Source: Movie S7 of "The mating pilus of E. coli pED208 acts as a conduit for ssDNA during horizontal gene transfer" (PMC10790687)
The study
The authors mix living donor and recipient E. coli and use light microscopy to ask what part the donor's conjugative pilus plays in DNA transfer. Donors carry the pED208 plasmid, which constitutively expresses the tra (transfer) genes, plus an inducible plasmid for the pilus subunit TraA with an added cysteine (T116C). Recipients are dam-deficient MG1655 cells expressing SeqA-YFP.

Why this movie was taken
It is a zoomed-in view of a boxed region of a larger field (Movie S6) of the donor-recipient mixture. Red is Alexa-Fluor 568 maleimide, used to label TraA in donor pili. Green is SeqA-YFP: weak and diffuse in recipients alone, it binds hemimethylated DNA, which recipients cannot make themselves, so bright spots report DNA received from a donor. Both colours are overlaid on brightfield in a single panel. Live confocal imaging at 23°C, 100x oil objective; 21 frames. Frame interval and scale are not given.

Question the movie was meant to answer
Where are the red and green signals relative to the cells and to each other, and how do they change over time?

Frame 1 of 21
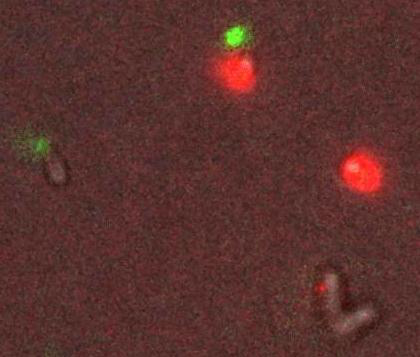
Conjugation moves a plasmid as single-stranded DNA from donor to recipient through a type IV secretion system. F-family donors such as these, carrying pED208, build pili from TraA subunits held in the inner membrane, extending and retracting them to catch recipients and draw them in. Whether DNA can also pass through an extended pilus, before the cells touch, is a question this mixture can address. Maleimide marks the cysteine in TraA. In the recipient, an incoming methylated strand becomes hemimethylated once its complement is made, and because the cell lacks Dam it stays so, holding SeqA-YFP in a focus.

At the start, two well-separated cells carry heavy maleimide label over their whole bodies. They are probably donors, though dye entering damaged cells and reacting with other thiols would look similar. A compact, bright SeqA-YFP focus lies right beside one of them, so that recipient may already have received DNA; its outline is not resolved, and adjacency doesn't prove this neighbour was the donor. A weaker focus with a diffuse haze lies at the end of an unlabelled rod. Two other rods touch end to end, with a small maleimide spot against one flank, perhaps a short or detached pilus. No extended pilus is resolved between cells.

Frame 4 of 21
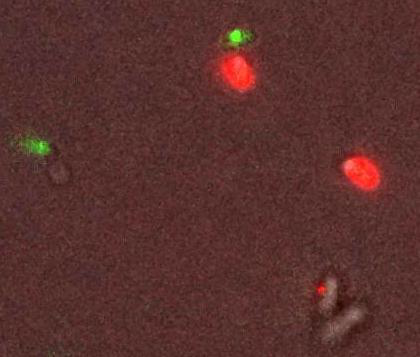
The recipients hold their SeqA-YFP in place. The focus beside the labelled cell keeps its position and is now a compact spot within a dimmer, elongated patch, as expected if SeqA is clustered on hemimethylated DNA with unbound protein around it. A narrow gap separates this signal from the labelled neighbour. The focus was already there in the first frame, so any transfer that formed it came before imaging, and its route is unknown.

The weaker signal also sharpens, into an elongated patch with a brighter end that lies at an angle to the unlabelled rod. This could be a second recipient meeting the rod, but no separate cell outline is resolved under the YFP. It could also be the same, tilted cell caught in another pose if fluorescence and brightfield were not exposed together.

The maleimide spot stays on the same rod's flank, so it is probably attached rather than drifting freely. No pilus is resolved between cells.

The labelled cells look slimmer and the touching rods now look parted, but the whole field changes together, so a shifting focal plane explains this better than cells changing shape or separating.

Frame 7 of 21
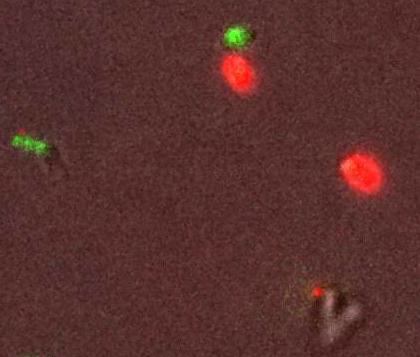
Both recipients keep their SeqA-YFP, but its distribution looks less concentrated. Beside the labelled cell, the compact focus broadens into a rounder, more evenly bright patch. The other recipient now carries uneven signal along most of its length, not mainly at the end near the unlabelled rod. SeqA may be binding several hemimethylated sites or mixing with unbound protein. However, the labelled cells widen and the unlabelled rod fades over the same interval, so a focus shift may account for much of this, and I wouldn't count it as new DNA arriving.

A faint maleimide spot becomes visible on that second recipient's flank, near its far end. It could be a pilus fragment or the tip of a pilus too thin to resolve, but no donor is visibly connected.

The rod in the lower pair shifts or tilts until its brighter maleimide spot lies at its pole and the two rods form a V. The spot stays close throughout, supporting attachment.

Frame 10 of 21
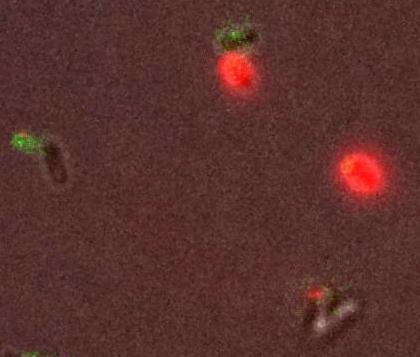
The recipients' SeqA-YFP now appears weaker, but this is poor evidence that SeqA has released DNA. Beside the upper labelled cell, the bright patch fades step by step to sparse signal around one small focus, while a dark cell body emerges there. The other recipient dims too, least at its far end, where the maleimide spot now overlaps its edge. Over the same frames both labelled cells gain wider halos and the unlabelled rod turns dark and distinct. Such a steady, field-wide trend suggests the focal plane is moving through the cells, perhaps as a z-series, so frame order may reflect depth as well as time. Bleaching could add to the YFP loss.

In the lower pair, the maleimide spot stretches into a short streak at the rod's pole, within a faint YFP haze: possibly a short pilus against a recipient with unbound SeqA. The V I read as movement may also be a focus effect. The pale spot on the isolated labelled cell fades as its body darkens, as expected of cell-body contrast passing through focus, so it gives no sign of SeqA-YFP or DNA there.

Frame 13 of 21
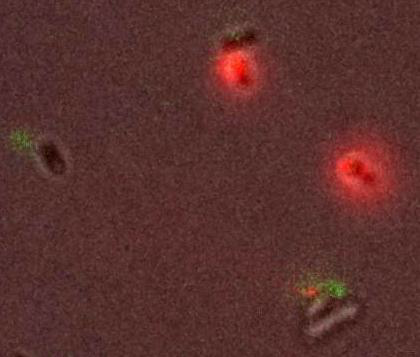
The lower pair now shows the SeqA-YFP signal that would be expected if a recipient there held donor DNA. A haze at frame 10 brightens step by step into a compact patch next to the short maleimide streak, which stays in place. SeqA could be gathering on newly hemimethylated DNA close to a pilus, but signal and streak lie side by side rather than clearly overlapping, and no labelled donor body is connected to them.

The alternative is that this recipient lies at a different depth. Over the same frames, SeqA-YFP almost vanishes beside the upper labelled cell and fades in the other recipient, whose maleimide spot is lost. The labelled cells gain wider halos and dark centres, and the lower rods go from a V to nearly parallel. Opposite YFP trends argue against bleaching alone and fit a moving focal plane, so I would not call this a transfer event yet. The dark centres are probably defocused cell bodies rather than lost contents.

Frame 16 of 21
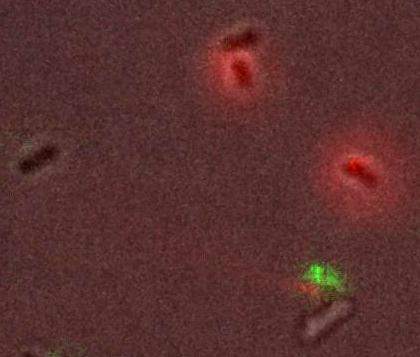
The recipient in the lower group now gives the brightest SeqA-YFP in the field. Its patch grows through the interval, shifts slightly away from the rods and ends with a concentrated spot. SeqA gathered on hemimethylated donor DNA would look like this, but the timing of any arrival cannot be read from the brightening. The maleimide streak stays against its edge, and a very faint line runs outward from it, possibly a longer pilus with only its base clearly resolved. No labelled donor body joins it, so the route of any DNA is still unproven.

The unlabelled rod swings through roughly a right angle while staying near the same place, as though loosely held or tumbling. Focus alone cannot produce this, so time passes between frames as well as any change of depth.

A sweep through depth remains the likelier cause of the brightness changes. In the wider mixture (Movie S6), most labelled bodies brighten once and then blur, at different frames, while brightfield bodies steadily darken. Here both labelled cells blur and dim, the other two recipients lose almost all YFP, and only one lower rod remains distinct, so the brightening is most simply a recipient coming into focus.

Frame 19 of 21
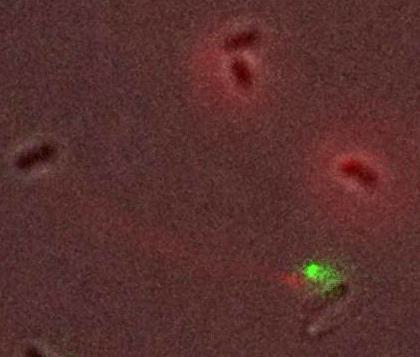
A recipient with a bright SeqA-YFP focus now sits at one end of what looks like a long donor pilus. The faint line extends at least four or five cell lengths from the maleimide streak, clearest at frame 18 and broader and blurrier by frame 19, as expected of a flexible filament swaying or leaving focus. The streak is therefore probably the sharp end of a long filament, not a short pilus, and if this cell is a recipient, that end is more likely the tip than the base I named earlier.

SeqA-YFP concentrates on the cell's pilus-facing side, consistent with hemimethylated DNA held near the contact, although it stays beside the maleimide rather than overlapping it. The dark body emerging beneath the signal is probably the upper rod of the original pair, changing contrast as it passes through focus. It lies about a cell width from the YFP, so it could be the recipient itself, shifted between exposures, or a neighbour of a recipient whose outline is not resolved.

The line points away from both labelled cells and fades before reaching the wobbling unlabelled rod. No donor is identified, and DNA travelling through the pilus isn't shown. Both labelled cells keep dimming, so focus is still changing.

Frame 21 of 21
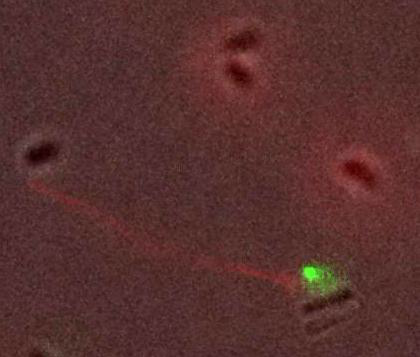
A long TraA-labelled pilus now runs from the SeqA-YFP-bright recipient almost to the formerly wobbling rod, six or seven cell lengths away. The filament sharpens at frame 20, and by frame 21 it is continuous, gently curved and ends about half a cell length short of that rod, further than I could follow it before. The rod is the nearest donor candidate, but a weak one. It has no maleimide body label, whereas in the wider mixture (Movie S6) labelled bodies visibly bear such pili. SeqA-YFP lay beside it earlier, so it may be a recipient. It also looks well out of focus while the filament is sharp, so the two may lie at different depths. The donor may be outside the imaged planes, or the pilus may have detached.

SeqA-YFP tightens into a focus on the recipient's pilus-facing side, with diffuse protein behind, as expected of hemimethylated donor DNA. The cells draw no closer and the pilus doesn't visibly shorten, so retraction isn't evident.

This arrangement fits transfer at a distance through an extended pilus, but it doesn't show DNA inside it or which cell built it. Changing focus hides whether pilus contact preceded the SeqA focus.

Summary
F-like donors assemble pili from TraA, and plasmid DNA enters recipients as a single strand. Once copied in a Dam-deficient recipient, it stays hemimethylated and can hold SeqA-YFP in a focus. No frame interval is given, so times are frame numbers, and the focal plane sweeps through the cells as frames advance, so frame order is largely depth.

At frames 1-7, SeqA-YFP is concentrated beside a heavily labelled cell and beside an unlabelled rod. Both signals fade by frame 16, probably mainly because focus moves away. In the lower group, a maleimide spot is present from frame 1; SeqA-YFP is patchy beside it at frame 13, bright by 16 and a compact focus with surrounding haze at 21, most simply because this recipient comes into focus. Between 13 and 16 the unlabelled rod turns through about a right angle, so cells also move in real time. A faint filament at 16 is a sharp, curved pilus by 21, running six or seven cell lengths from the SeqA-bright recipient to a point about half a cell length short of this rod. The bodies at either end do not draw together.

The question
Partly answered. TraA label covers two cells, marks spots beside recipients and, at frame 21, marks a long pilus. SeqA-YFP lies in recipient patches or foci beside the label, without clear overlap. The strongest evidence is frames 16-21: the focus sits at the recipient's pilus-facing side and retraction isn't visible. This fits DNA acquisition without close donor-recipient contact. The donor is not identified: the distant rod is nearest the pilus end but unlabelled, apparently at another depth, and had SeqA-YFP beside it earlier. The movie doesn't show DNA inside the pilus, firm attachment at either end, or the order of contact and focus formation. An earlier close contact with another donor remains possible.

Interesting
1. The final SeqA focus lies on the pilus-facing side, with diffuse protein behind. In another F-plasmid study, single-stranded DNA entered recipients mainly near the poles and was made double-stranded near that entry position (PMC9849209). The focus might mark DNA retained near entry, or simply a favoured position. Low confidence from one cell. Track pilus contact and SeqA in three dimensions across many pairs.

2. The maleimide mark beside the lower rods is brightest around frames 3-9 and stays visible as focus moves on, while the long filament is sharpest at 20-21. One pilus might climb past these cells and then run level, or two TraA structures might overlap. Low to moderate confidence. A time-stamped volume reconstruction would show whether they join and where the pilus begins.

3. Two cells carry whole-body maleimide label, whereas the rod near the pilus end doesn't. In the wider mixture (Movie S6) many bodies are labelled, some bear pili, and none coincides with a SeqA-YFP patch. This favours labelled bodies being donors over random dye entry into damaged cells, though damage confined to donors isn't excluded. Moderate confidence. Add a separate donor marker and a viability dye, and compare TraA without the added cysteine.

